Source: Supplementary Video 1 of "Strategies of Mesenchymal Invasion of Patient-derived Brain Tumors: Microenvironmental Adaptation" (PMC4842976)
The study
The authors embed tumorspheres of GSC11, a CD133-positive, patient-derived glioblastoma stem cell line, in hydrogels meant to imitate brain tumor surroundings, and test how the matrix affects cell behaviour. They compare collagen alone (non-HA) with collagen interpenetrated by hyaluronic acid (HA-rich).

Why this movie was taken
It is one of a pair of time-lapse movies (Videos 1 and 2) comparing tumorspheres in the two matrices. The caption does not say which matrix this one shows; the order in the text suggests collagen alone, but this is unsure. One tumorsphere is shown in a single greyscale panel that looks like transmitted light. The cells carry GFP, but no fluorescence colour is shown, and no drug treatment is mentioned for this experiment. The printed clock runs from 00:00:00 to 72:00:00 (apparently hours:minutes:seconds) over 289 frames, so about 15 min per frame. The scale bar's length is not given.

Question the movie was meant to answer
How do the tumorsphere and its cells behave in the surrounding matrix over time, including cell shape, position and movement, if these change?

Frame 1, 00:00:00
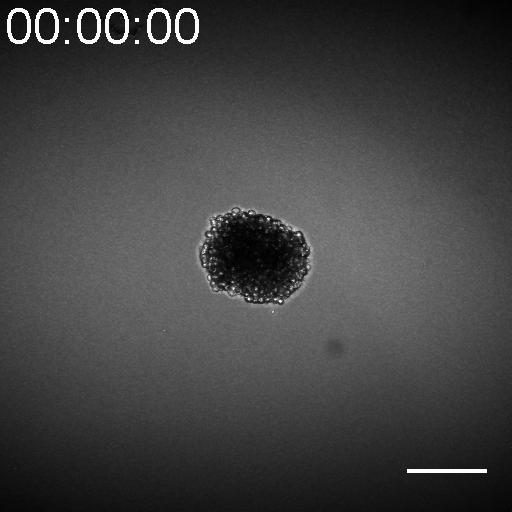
The tumorsphere is a compact aggregate of GSC11 glioblastoma stem cells, held together by cell-cell adhesion and just embedded in a hydrogel it did not build. In suspension, such stem-like cells self-renew as floating spheres. In a matrix, each surface cell gains a new choice: stay attached to its neighbours, or grip the gel. Collagen I offers fibres that integrins can bind and actomyosin can pull on. Hyaluronic acid, the main polysaccharide of brain matrix, binds CD44 and other receptors but also fills the pores between fibres and changes the gel's mechanics. The experiment asks which way that balance tips over three days, though which gel this is remains uncertain.

At the start, the cells are all still in the sphere. Those on the rim are round and refractile, individually bulging from a slightly lumpy, oval surface, and none shows a resolvable protrusion, which suggests that they have not yet spread on or pulled against the matrix. The core is opaque because many cell layers block and scatter the transmitted light; that darkness alone does not show necrosis. The surrounding gel contains no recognisable cells, so any that appear there later most likely came from this sphere. Individual collagen fibres are not resolved, so early matrix remodelling could go unseen.

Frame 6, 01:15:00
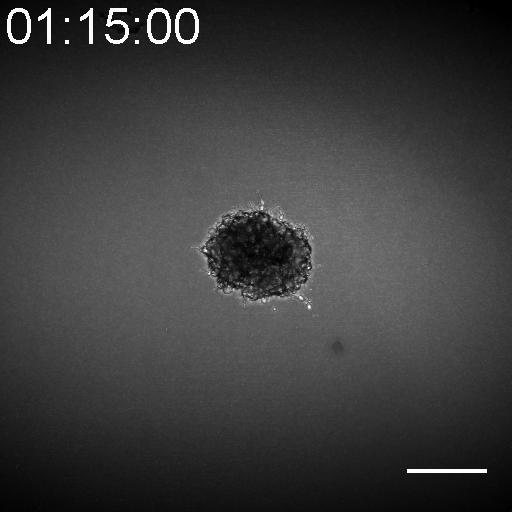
The rim cells have begun to engage the matrix, turning from rounded sphere members into protrusive cells within about an hour. The first fine processes appear at the upper edge by about 30 to 45 min, followed by others at the opposite lower edge and then a pointed one on the flank. Meanwhile many rim cells lose their smooth, refractile outlines and the border becomes ragged, as expected if they are flattening and probing the gel.

This speed suggests that the cells are using adhesion receptors and actin they already have, probably integrins gripping collagen, rather than waiting for a new gene programme. Protrusions on several sides argue against a single external cue. Near the lower edge, small bright bodies now lie outward along a process; they could be leading cells or shed fragments. The sphere keeps its size and cohesion, so this is the start of invasion at most. The core's lighter look may reflect a focus shift.

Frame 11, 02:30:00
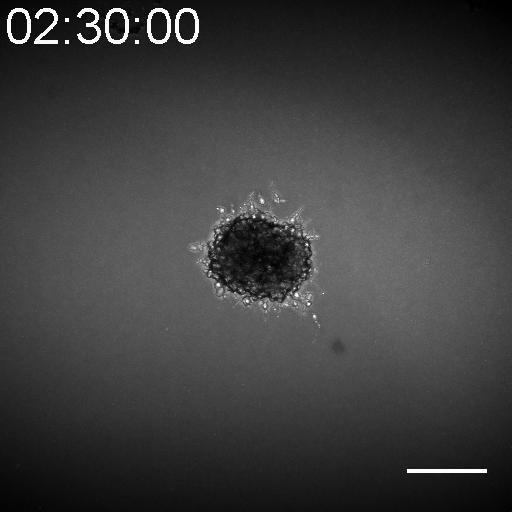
Rim cells are now beginning to invade, moving their bodies into the matrix behind the processes they sent out. At the upper edge, a thin process lengthens by 01:45 with a bright cell body at its base, and by 02:00 bodies sit beyond the rim. On the flank, a rounded body appears within the earlier pointed protrusion. This order, process first and body second, resembles the mesenchymal migration described in other glioma cells, in which the leading process grips the matrix and actomyosin probably pulls the nucleus forward.

The outermost body near the lower edge extends a long, fine process by 02:15, then shortens it by 02:30 while the body stays put, which suggests exploratory grip and release. Such activity favours a live leading cell over the shed fragment considered earlier. Cells emerge around most of the rim, mostly singly, though thin links to the sphere may remain. The core keeps nearly its original size, so few cells have left.

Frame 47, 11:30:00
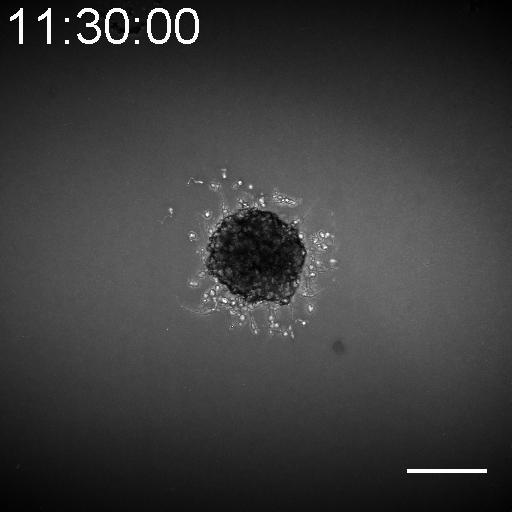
The tumorsphere is now shedding many individual cells, so early probing has become dispersal into the matrix. By 07:00 separate bodies surround the rim, and by 11:30 clear gel lies between many of them and the core. Nine hours is short for proliferation to account for this, so most probably migrated out.

Their movement is not simply outward. The farthest lower-edge cell holds its outer position from about 07:00 to 09:00, then moves back toward the sphere by several body lengths by 11:30, with a process leading that way, so it has reversed. At the upper edge, radial strands of 04:00 to 05:30 give way to cells lying partly along the rim, and one outer cell carries a long, bent process. Many bodies stay rounded and bright with thin processes, so spreading is probably limited, with repeated grip and release.

The core changes from oval to nearly round, narrowing slightly in one direction and widening in the other with no measurable loss of area. Residual cohesion and cortical tension could reshape it, as could cell loss at its ends or slight rotation. Dispersal alone does not identify the gel.

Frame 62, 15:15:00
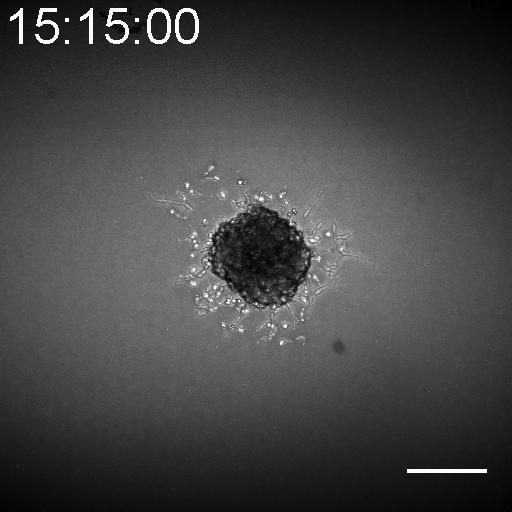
The escaped cells are now polarising, so many that were compact and rounded become spindle-shaped, with one dominant process pointing away from the sphere. On one flank, fine processes lengthen from about 12:45, and by 15:15 slender cells fan outward there. Off the upper edge, an outer cell shows a long process by 14:30 and then a drawn-out body with a forked tip, though a focus shift may sharpen this last step. The earlier reading of limited spreading therefore now holds only for some cells.

Process tips gain more ground than cell bodies, which suggests that the cells are establishing grip before hauling the nucleus through the gel. Their mostly radial orientation could reflect fibres aligned by traction, a chemical gradient or crowding near the sphere; none is visible here. Rounded cells persist, especially along the lower edge, perhaps between grips or preparing to divide. The core has not visibly shrunk, so most cells probably remain inside, although division could offset losses.

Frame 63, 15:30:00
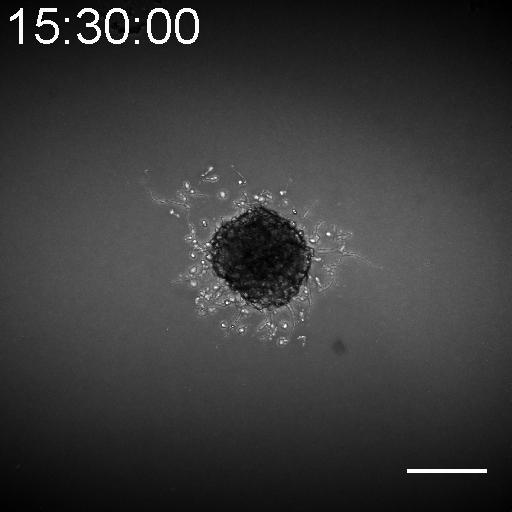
The invading cells have barely moved in this quarter hour; most of the apparent change comes from a new focal plane, since cells all around the sphere sharpen or fade at once and the background dims. Rounded bodies around the rim keep nearly the same positions, so the cell bodies are advancing slowly or pausing.

The new plane does show that the cells are invading in three dimensions. Off the upper edge, a compact cell now shows a long, fine process pointing away from the sphere, and a neighbour that looked blurred appears tapered. Spindle cells on the opposite flank partly fade, probably because they lie at another depth. The outermost processes on both flanks can be followed farther out, through growth or better focus. The earlier note's count of rounded cells may therefore be too high, as some probably have processes outside the focal plane. The core's altered outline is not evidence of reshaping.

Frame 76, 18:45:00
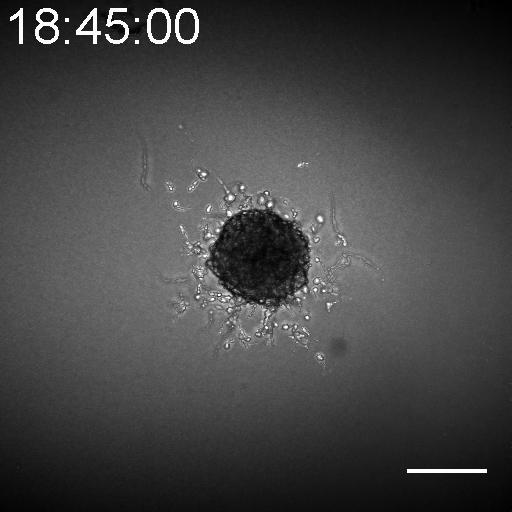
The leading cells are now completing the migration cycle, as their bodies and rears catch up with the processes sent out earlier. The outer cell beyond the upper flank shows this best: its bent process straightens and lengthens by 17:00, then its rear leaves the neighbouring cells, and by 18:45 it lies alone as a slender spindle. Probably its front adhesions hold while actomyosin contracts and the rear releases. The slow body advance seen before was therefore a pause, at least for this cell.

Other cells gain ground individually above and below the sphere, while a long process on the opposite flank stays near its earlier reach. There, another cell extends a process along the sphere's side rather than radially, which weakens the idea of one outward cue and fits local fibre guidance. Single, unsynchronised advance suggests weak cell-cell adhesion once cells escape. Many compact cells stay near the rim, and the core keeps roughly its size, so only a minority lead.

Off the upper edge, a tiny bright body leaves a compact cell at about 16:45, travels several body lengths outward by 17:30, then eases back from about 18:00. It outruns the cell bodies around it, so it is probably the swollen tip of a fast-extending process, although a shed fragment remains possible.

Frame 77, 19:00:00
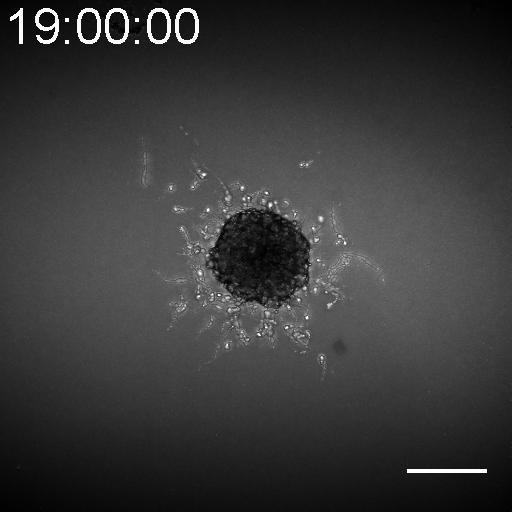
The invading cells hold nearly the same positions over this quarter hour, but a shifted focal plane, marked by simultaneous sharpening and dimming all around the sphere, shows how far their processes reach. Off the upper edge, the tiny far-out body now lies on a faint, beaded line running back toward the compact cell it came from. This favours a swelling or tip of that cell's long process over a shed fragment, though a trail of membrane remnants would look similar. If so, this cell keeps a probe several body lengths ahead while its nucleus stays back.

Fine processes also appear farther out on the near flank and below the sphere, through growth or better focus. One small cell changes from a bright body with a curved tail to a short spindle lying in a new direction, probably a local reorientation. The outer spindle loses its hooked rear, consistent with rear release, but focus could also explain this. The core keeps its size.

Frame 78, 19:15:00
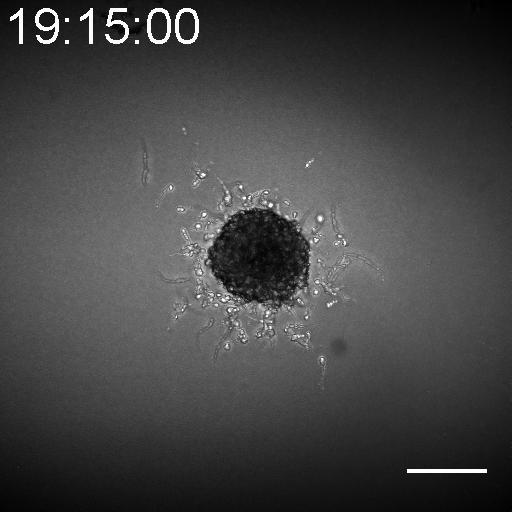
The invading cells mostly hold their ground while a few reorient or probe. Another focal change affects the whole sphere, so appearances alone are weak evidence of movement. The clearest actual change is in the small cell beyond the upper flank: its paired bright bodies, which lay side by side, now line up along the direction of its fine process and have shifted slightly that way. It is probably swinging its body into line with a gripped process before advancing.

Nearer the lone outer spindle, a compact cell now shows a long process running roughly around the sphere rather than away from it. A faint trace there earlier suggests that it was partly hidden by depth, but its direction again favours local guidance over a single outward cue. Below the sphere, the outermost cell's process reaches farther while its body stays put, through growth or better focus. The far-out body persists although its beaded line fades, leaving its attachment unproven. The core shows no clear loss of size.

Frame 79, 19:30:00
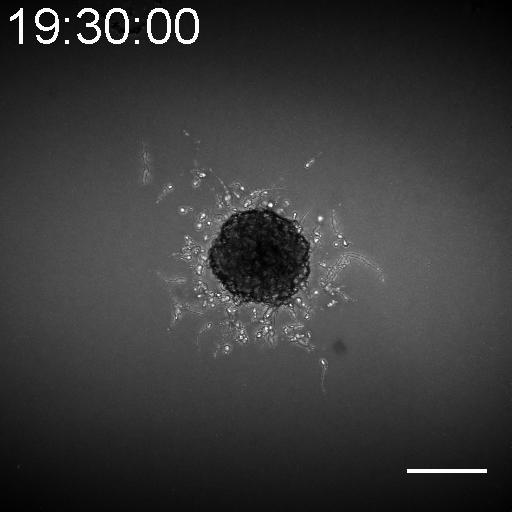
The invading cells again hold nearly the same positions, and another focal shift, which blurs the lone outer spindle while sharpening other cells, accounts for most of the difference. The far-out body off the upper edge is the exception: it lies slightly nearer its parent cell than at 18:45, continuing its slow return, and the beaded line leading back toward that cell is clear again. The line's earlier fading was therefore probably a depth effect. A drawn-back body on a line favours a long, thin process with swellings that is being retracted after an unsuccessful probe, although a membrane trail remains possible.

The new plane also shows a cell at the upper rim with fine processes running almost along the sphere's surface, more evidence that cells follow local paths and not only an outward cue. The small cell beyond the upper flank keeps its new alignment, so its reorientation looks real, but it has not yet advanced. Below the sphere, the outermost cell's body and process tip both lie slightly farther out, perhaps a small step forward. The core's size is unchanged.

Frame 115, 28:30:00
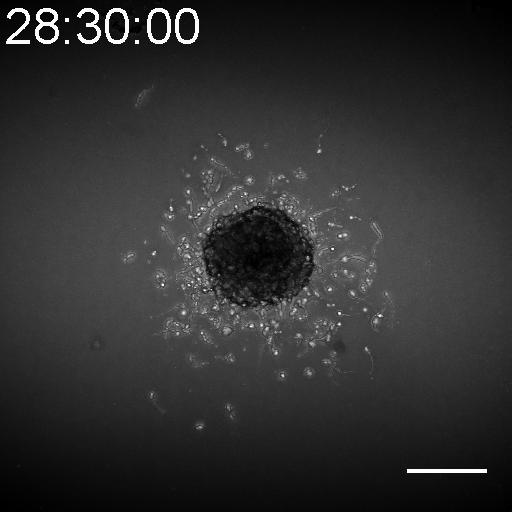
The invasion front is now widening and filling in: where only a few processes reached on the flank opposite the lone spindle, cell bodies now lie, and several separate cells have moved far out below the sphere, the first reaching there by about 25:30. The cells still travel singly and unevenly. The lone outer spindle moves fastest between about 21:00 and 24:00, then slows, ending shorter but much farther out. The small realigned cell beyond the upper flank makes a short step by about 20:30, rounds up and stalls for about four hours, then from 24:45 stretches back toward the sphere before sending a new process outward at 28:00. It probably tests both directions before either grip holds, so grip and contraction appear to limit each cell separately.

The core is now slightly larger, its width rising gradually by roughly a tenth even while it sheds cells. Division inside probably replaces losses, though loosening or flattening of the aggregate could contribute, and focus shifts blur its edge. Close pairs of rounded cells in the gel could be daughters, but no division is clearly seen. Many compact cells remain near the rim, so the sphere still supplies invaders.

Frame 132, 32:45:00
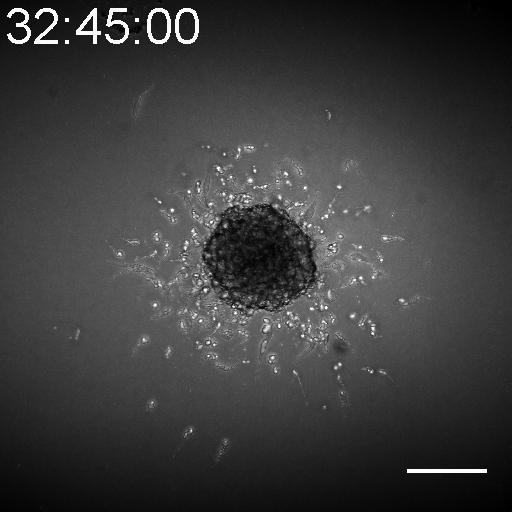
The invading cells keep dispersing by turns, with some advancing while others pause. The small cell beyond the upper flank, probably the one noted as stalled, now travels steadily along the line of its outward process, mostly between about 29:15 and 32:00. That supports the idea that a gripped process sets the path the body later follows. Below the sphere, one of the far cells moves a few body lengths outward, while its neighbour barely advances and instead shows a long process pointing away. The lone outer spindle gains almost no ground although it looks longer. Such uneven progress under shared conditions suggests that each cell's adhesion, contraction and local pore space limit its speed.

On the lower flank, a blurred body moves outward and sharpens by about 32:00, probably a cell migrating in from another depth, so one plane undercounts invaders. The core holds its size within focus changes, so probably division still offsets losses or few cells are leaving.

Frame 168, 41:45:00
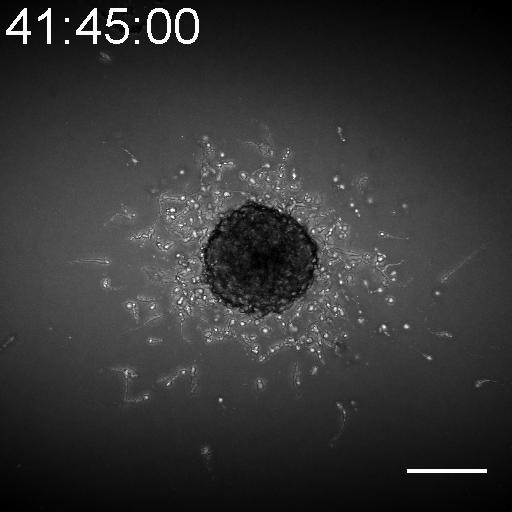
The tumorsphere keeps feeding a spreading invasion while each escaped cell still sets its own pace and direction. The lone outer spindle resumes its advance after its earlier stall, swinging its front process sharply to a new line at about 35:15 to 36:30, moves mostly by 38:45, then slows and becomes compact. A cell on the lower flank covers most of its ground after 38:45, and another on the opposite flank moves outward steadily. This stop-and-go motion fits repeated cycles of extension, grip and rear release. By contrast, a small cell beyond the upper edge drifts back toward the sphere from about 37:15 while others move out, which looks more like a reversal than whole-gel movement.

The far cells below gain little net distance, and fewer are visible, perhaps because some left focus. Nearer the sphere, cells crowd the gel and some processes meet or overlap, possibly along shared paths, though contact is unproven in one plane. The core is rounder and slightly larger, having grown mainly across its shorter dimension. Division probably more than offsets losses, although loosening could contribute; no division is clearly seen.

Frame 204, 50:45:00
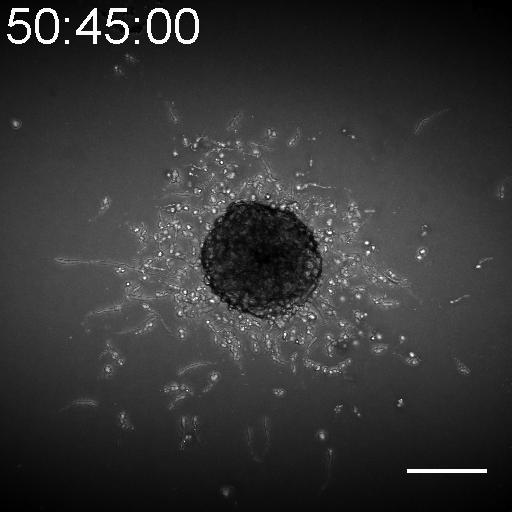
Invasion is now carried by individual cells switching between fast, spindle-shaped travel and compact stops, and the lone outer cell has probably divided. Having become compact by about 42:15, this cell stays almost in place for over four hours, puts out thin processes at 47:15, spreads into a long arc by 48:15, and separates into two neighbouring bodies by 48:45 that remain apart. Rounding followed by a split fits mitosis with daughters spreading before they part, although two overlapping cells could look similar and no cleavage furrow is resolved.

Rounding does not always mean division. A cell off the upper flank travels steadily along its outward process until about 47:45, then shortens, turns and is round by 50:00 without splitting. The farthest cell below the sphere likewise advances early, then becomes compact and stops. A new spindle covers much ground beyond the upper rim after 47:45, while another on the far flank curves off its outward line, as expected if local matrix steers it.

Two touching cells below the sphere separate by about 44:45 and take different paths, supporting weak cell-cell adhesion. The core widens gradually by about a twentieth, so proliferation probably still replaces departing cells, though loosening could contribute.

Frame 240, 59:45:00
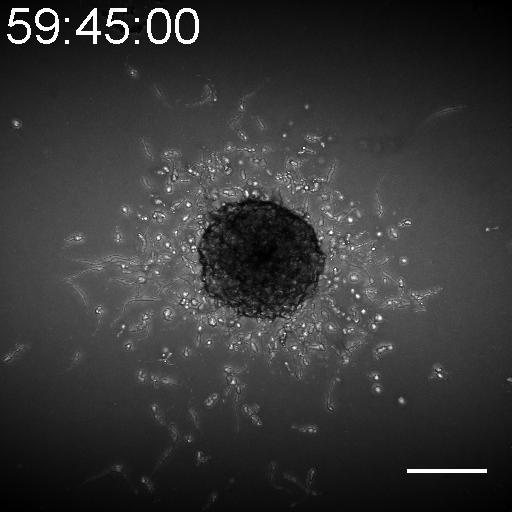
Dispersal now looks more like wandering of individual cells than a steadily advancing front. The new spindle beyond the upper rim moves outward until about 53:45 to 55:15, then retreats over the next several hours while staying elongated. It grows a process on the side facing the sphere as the outer one shortens. A distant round body hardly shifts, so this is probably a true reversal, not gel drift. The cell's contractile machinery probably switched its leading end, letting it retrace a path already opened or aligned in the gel.

On the flank below that spindle, other slender cells gain ground until about 55:15, then largely stall with branched processes, as if probing several routes. More spindles also reach the far gel below the sphere, while some distant cells on the spindle's side leave the field or the visible plane.

The two probable daughters of the lone outer cell remain separate cells through 59:45. One stays mostly compact, while the other becomes a thin spindle and shifts back toward the sphere, so they behave independently, as daughters of a division would, though this is not proof. The core widens by about another twentieth despite the crowded halo, so proliferation probably still outpaces cell loss, although loosening remains possible.

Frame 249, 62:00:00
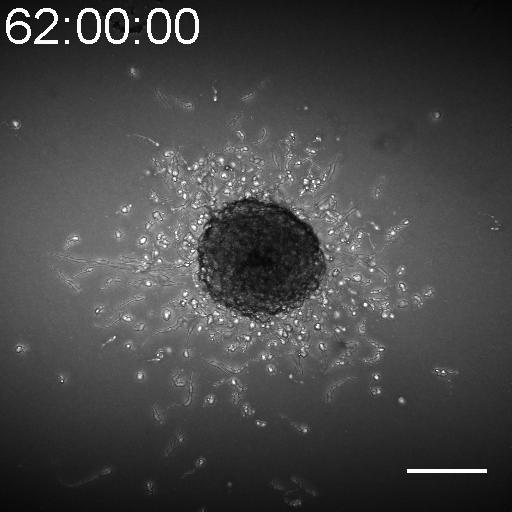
Some far-travelled cells are now giving up their elongated shape while others extend along shared routes. The spindle that reversed beyond the upper rim stays slender through 61:00, still easing back toward the sphere, then becomes a compact round body by 61:15 and remains round at 62:00. Distant round bodies nearby barely shift, so this looks like real rounding. Such abrupt shortening fits adhesion release with cortical contraction, perhaps entry into mitosis; no split follows yet, so division is unproven. A distant spindle on the lower opposite flank also rounds up.

On that same flank, slender cells and processes now form nearly parallel strands running from the rim to the far gel, clearest from 61:00. They probably share collagen aligned by traction or a path opened by earlier cells, though a focus shift helps reveal them. Just below, a small cell holds out a long process around 61:00 to 61:30, then shortens it with little body advance: a failed probe. The core barely changes size.

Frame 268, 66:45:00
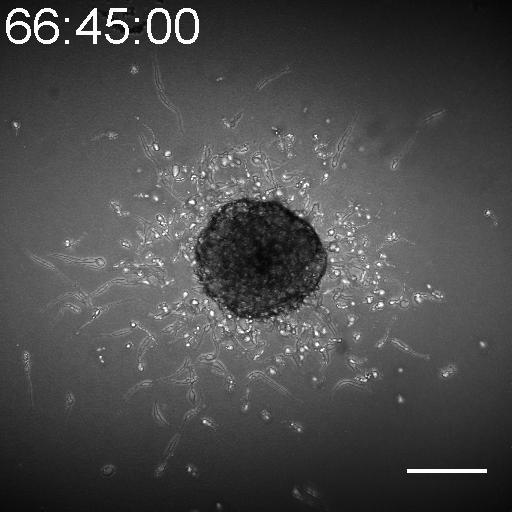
Rounding now looks like a reversible pause in migration for some cells. The round body beyond the upper rim stays compact until about 65:45, more than four hours in all, then is slender again at nearly the same place by 66:00. No split is seen, which weakens the earlier suggestion of mitosis. A spindle advancing from nearer the rim now points along the same line, perhaps using the same path. On the lower opposite flank, another far round cell puts out a brief process at 62:45, then re-elongates by 66:00 in a new direction across the radius, as if its front had been reset. Conversely, a far cell below shortens and rounds.

The parallel strands on that flank creep outward, then break up near the rim into separate spindles farther out by 66:45, consistent with cells leaving along a shared track, though a focal change contributes. The core is at most slightly wider, so cell losses are probably still replaced.

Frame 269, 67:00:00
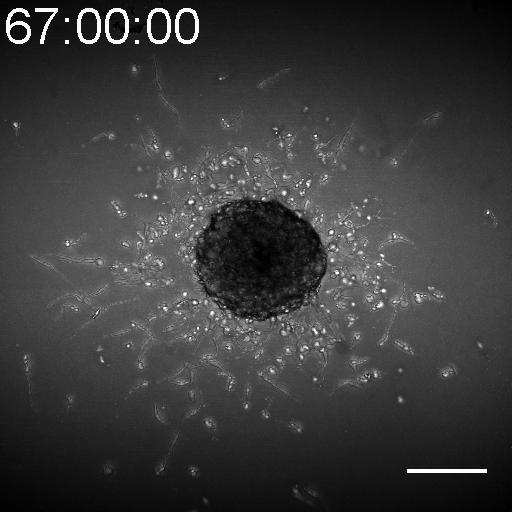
The invading cells largely hold their positions over this quarter hour. A new focal plane dims the field and thins or blurs many spindles at once, so most apparent shortening is not retraction. The two spindles in line beyond the upper rim, the outer one being the cell that had rounded up, stay elongated in nearly the same places. That supports renewed polarity after the rounded pause, but not yet renewed travel.

On the opposite lower flank, the strands fade while a faint beaded line appears nearby, running from the far cells back toward the rim. It could be a thin process or a membrane trail. The strands therefore probably span several depths, and their earlier break-up may owe more to focus than I suggested.

Below the upper-rim spindles, one cell shows a longer process toward a neighbour, while another looks more compact; either could be real or a depth effect. The core keeps its outline and size, so its darker interior is not evidence of cell death.

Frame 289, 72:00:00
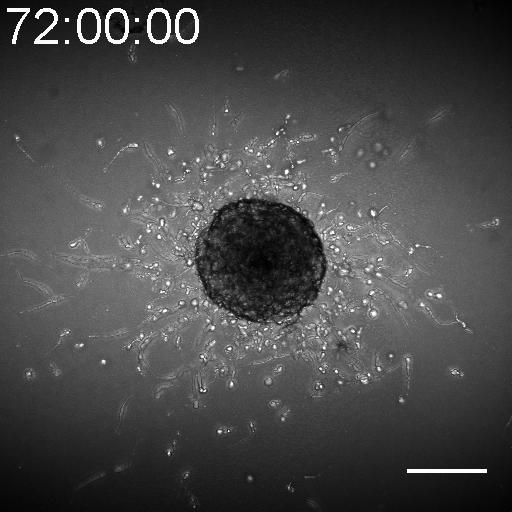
At 72 hours the tumorsphere is still a cohesive reservoir of cells, while its escaped cells continue mesenchymal-like, stop-and-go invasion. On the lower opposite flank, long, nearly parallel spindles and processes again run outward from near the rim, clearest from about 70:15, and the outermost cell there reaches farther than before. Their return along much the same line supports a lasting shared path, probably aligned collagen or a track left by earlier cells, although depth still affects what is visible.

Other cells change state independently. A far cell below that flank keeps its long tail until about 67:45 but is compact by 68:45, while another far cell, round at 66:45, has stretched out again by then. Below the opposite flank a cell extends outward into a long, thin process by 71:15. The two in-line spindles stay elongated but make only small steps.

The core is slightly rounder but no smaller, so proliferation probably replaces departing cells, although no division inside it can be resolved. Extensive single-cell dispersal is compatible with collagen alone, but dispersal by itself does not identify the gel.

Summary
The tumorsphere acts as a cohesive, probably growing reservoir that releases glioblastoma stem cells singly into the gel. At 00:00 all recognisable cells are in a compact oval aggregate. Rim cells extend processes within about an hour, and bodies follow by 02:00 to 02:30. This is fast enough to use existing adhesion and actomyosin machinery, probably integrins gripping collagen. By 11:30 separate cells surround the sphere, and by 15:15 many are spindle-shaped, though round cells persist.

From about 17:00, individual cells complete cycles of extension, body advance and rear release, then pause, turn or round up. The lone cell that led until 38:45 stops, becomes compact and probably divides, being two cells by 48:45. A different spindle reverses (53:45 to 59:45), rounds and re-elongates without splitting (61:15 to 66:00). By 72:00 cells reach the edges of the field on several sides. The core first becomes rounder with little change in area. It then enlarges to roughly one and a half times its starting projected area despite losing cells. Proliferation probably contributes, but loosening or flattening could too, and no division is resolved inside it.

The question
The movie answers the descriptive question clearly for this sphere: its cells disperse extensively, mostly singly, and switch between round and spindle shapes, while the core stays cohesive, rounds and enlarges. The frames at 00:00, 15:30, 19:30, 59:45 and 72:00 show the sequence. Leading processes, intermittent movement and weak attachment between escaped cells fit mesenchymal-like invasion, but adhesions, forces and fibres are not seen. It answers the matrix question only partly. In the paired movie a somewhat larger sphere puts out its first clear processes one to two hours later, yet its cells also disperse singly and end about as far out. Both gels therefore permit invasion, and neither dispersal nor final reach identifies this one; one sphere per gel cannot separate matrix from sphere differences. Single-plane imaging with focus shifts also makes cell counts, process lengths and short-interval movements unreliable.

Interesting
1. The core enlarges while shedding cells, clearest between 19:30 and 59:45. Division may outpace departure, or the aggregate may loosen or flatten. I am confident of the enlargement, moderately of proliferation. Three-dimensional imaging with a nuclear label and EdU, with and without a division blocker, would separate these.

2. Rounding of far cells has two outcomes. The lone outer cell, compact from 42:15, is two cells by 48:45, whereas the upper-rim spindle rounds for over four hours and re-elongates without a visible split (61:15 to 66:00). Rounding may be mitosis in the first and lost grip with a polarity reset in the second. I am fairly confident of both cells' identities, moderately of the division. FUCCI and F-actin reporters, with acute myosin inhibition, would test this.

3. Cells on one flank use nearly parallel routes, visible around 61:00 and again from 70:15. Earlier invaders may align fibres or open tracks that others follow. I am fairly confident the pattern recurs, less so of its cause, because depth affects visibility. Reflectance imaging of collagen with bead tracking, with and without MMP inhibition, would show whether alignment or proteolysis precedes following cells.

